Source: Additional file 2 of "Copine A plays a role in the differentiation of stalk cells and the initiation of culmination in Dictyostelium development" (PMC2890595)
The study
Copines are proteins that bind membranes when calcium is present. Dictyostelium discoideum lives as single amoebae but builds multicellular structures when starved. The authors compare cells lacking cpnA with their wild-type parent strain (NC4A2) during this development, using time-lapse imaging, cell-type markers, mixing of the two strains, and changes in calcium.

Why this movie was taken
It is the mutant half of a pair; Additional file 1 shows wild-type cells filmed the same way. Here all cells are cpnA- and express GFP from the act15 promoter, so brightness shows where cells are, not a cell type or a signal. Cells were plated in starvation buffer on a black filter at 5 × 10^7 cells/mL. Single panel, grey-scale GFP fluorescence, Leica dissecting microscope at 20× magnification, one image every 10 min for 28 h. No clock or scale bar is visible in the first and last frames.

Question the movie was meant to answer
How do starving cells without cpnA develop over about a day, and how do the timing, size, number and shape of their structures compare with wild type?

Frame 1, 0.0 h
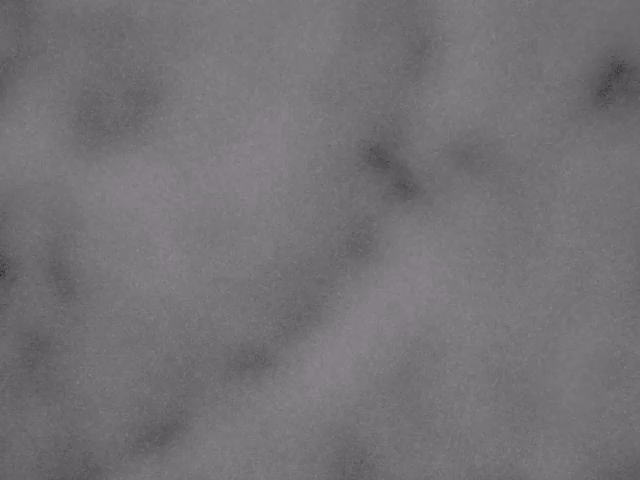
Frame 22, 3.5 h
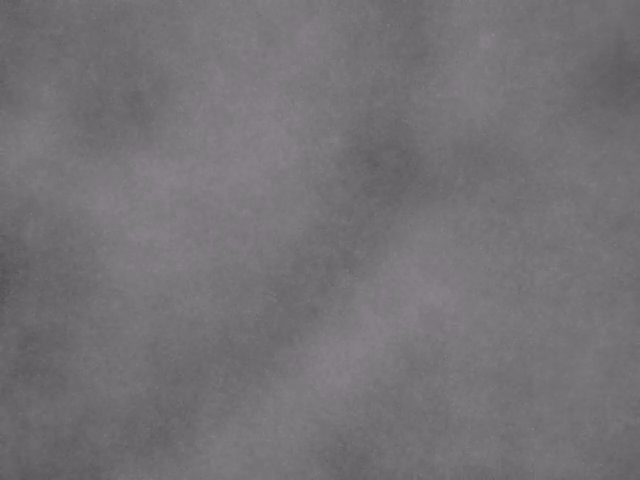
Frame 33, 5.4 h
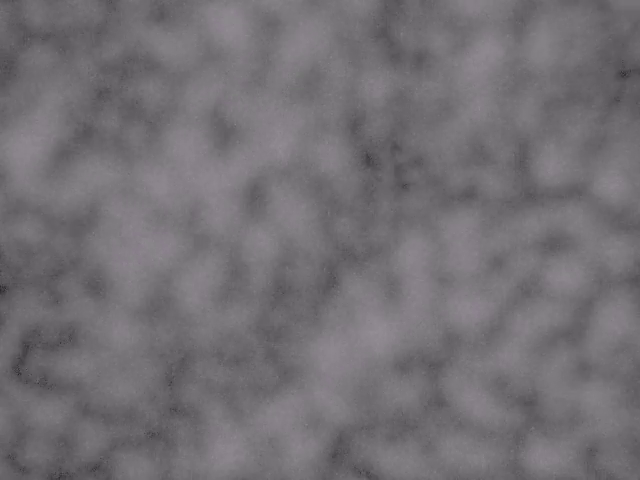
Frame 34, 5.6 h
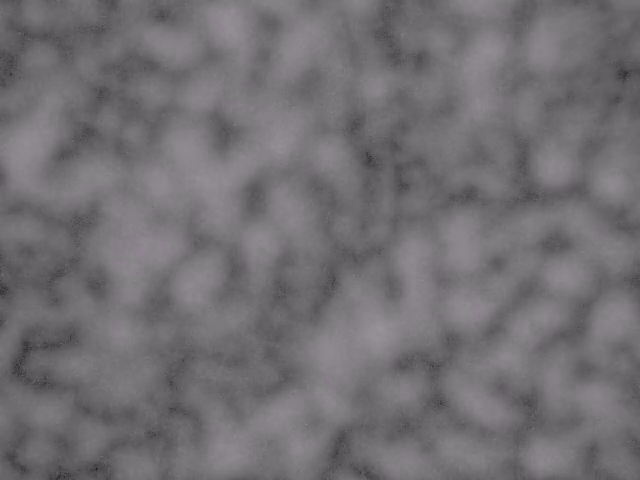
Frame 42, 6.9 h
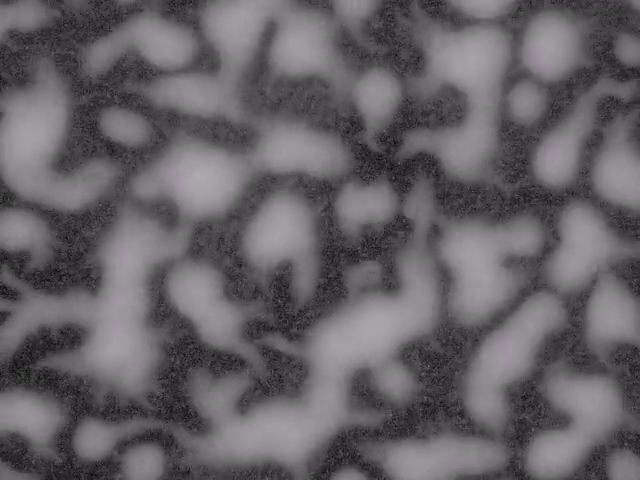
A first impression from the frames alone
The largest slug may trace back to a patch of denser cells at time zero. Seen: a brighter diagonal strip lies in the lawn at 0 h, beside a thin cleft. It stays visible through the even phase. At 6.2 to 6.9 h the largest branched mass forms along the same line, and that mass becomes the largest mound and slug. The filter by the old cleft ends up among the barest ground. Inference: in so dense a lawn, local starting density may set territory mass more than signalling-centre spacing does. If so, slug size partly records plating, which matters when mutant and wild-type sizes are compared from one field each. The notes treated the early unevenness as transient.

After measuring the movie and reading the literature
Uneven plating foreshadows where slime mould mounds form
In two films, one of mutant and one of normal slime mould, slightly brighter patches of the starting cell layer are where more mound material lies hours later, but whether starting cell density decides how big a mound or slug becomes is not settled.

What cannot be tested comes first: these films contain no graded lawn, cell counts or filter relief, so cause is inferred.

Starved Dictyostelium cells on a filter look even for about four hours before gathering. The first reader saw that the sheet is uneven and that a bright diagonal strip seemed to become the largest mound and slug. The strip is real: 18 grey levels above the adjacent cleft at the first frame, about 100 by 8 h. It becomes one elongated aggregate along the same line, then a mound and a slug followed to 17 h. It is the largest single mound at 12-13 h, but a neighbour matches it at 13.7 h, and broader ground at upper left was brighter.

The field-wide map is stronger than the anecdote. In 2 of 2 movies early brightness predicts where aggregates lie (mutant r 0.59 to 0.44, wild type about 0.5). It survives without the strip, with broad gradients removed, and in 6 of 6 blocks of each field. It fades in the mutant once slugs move, r 0.08 at 15 h. Lighting fails as a full account, though a small part is not excluded. More cells, or a wrinkle that holds them, both fit.

That starting density sets mound size is only partly supported. Mean mass rises from the dimmest to brighter thirds of ground in both strains. Yet mass follows the traced territory area more closely (mutant 0.76-0.83 vs 0.40-0.58; wild type 0.67-0.89 vs 0.07-0.30), and the two largest wild-type aggregates came from average ground. Against my own ranking, the difference is secure in just 1 of 5 mutant and 3 of 4 wild-type settings, and brightness adds information at equal area in wild type (4 of 4) but not in the mutant (0 of 5). In the mutant, brighter ground tends to lie in larger territories (4 of 5); in wild type it does not (0 of 4). With one field per strain that contrast is only a lead.

Plating unevenness is of similar size in both fields, so it gives no reason to overturn the authors' size difference, which also appears by eye on other filters. Figure 2 shows a crop without the strip and no starting image. The nearest opened work, a simulation placing centres in denser patches, predicts the direction. What is left as new is a measurement on two real lawns; apparent amplification of contrast may be optical. Graded lawns imaged linearly would decide.

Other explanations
1. Fixed uneven lighting as full account: about 5%. Test: band-pass, cross-movie, late floor. FOR: both fields are dim at lower left; their early images correlate 0.30-0.40. AGAINST: the link survives band-passing; the other movie's early image predicts weakly (0.10-0.13 at the finer scale, 0.21-0.30 at the coarser); late floors are strip 31-36, cleft 29-31, beyond 27-30 grey levels. The strip's floor is slightly the highest, attributed to debris, so a small lighting part is not excluded.
2. Filter wrinkle or scratch causing strip and cleft: about 35%, untested. FOR: straight cleft with bright edge; straight-sided dark patch in wild type. AGAINST: the field-wide link holds without them.
3. Chance: under 5% for the field map (p 0.001-0.002); not excluded for the single strip-to-largest-slug case (n = 1, not repeated).
4. Signalling-centre spacing and stream fusion set individual mass: about 55%. FOR: territory area (above); nearest-neighbour spacing correlates with mass at p < 0.03 in 6 of 7 settings (0.33-0.63). AGAINST: one setting not (0.28, p 0.27); centres were never observed; the area measure is partly circular.

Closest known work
Nearest opened: PMC6408547 (passages), a simulation in which signalling centres arise in denser areas below about a monolayer. Same: uneven cell distribution chooses aggregation sites. Differs: model, sparse cells, no mound mass. Left as new: a within-field measurement on two real dense lawns, 1 per strain.
PMC5396852 (passages): whole-field density as control parameter; no local map. PMC6592521 (passages): tert mutant, whole-plate density varied in S5 Fig. PMC5541345 (passages): counting factor and adhesion set aggregate size at fixed density. Not opened, search opening only: PMC6889452 (density threshold), PMC2699541 (spiral positions from cell properties). Ten title/abstract searches found no paper correlating local starting density with later mound mass; that is a limited search.

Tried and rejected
Lighting as main cause. Removing strip, cleft and wild-type dark corner: link persists. Territory tracing at f50: 6 interior objects only, rho 0.83 discounted; log-log density slopes ran from 0 to 8 and are unused. Per-mound correlation with early brightness around the mound depends on threshold: mutant 0.26-0.62, significant only at f46; wild type 0.08-0.45. My first wording that brightness was not significant for mound mass was too strong: it is in 3 of 5 further mutant settings. Comparing absolute density between strains: impossible, exposure unknown.

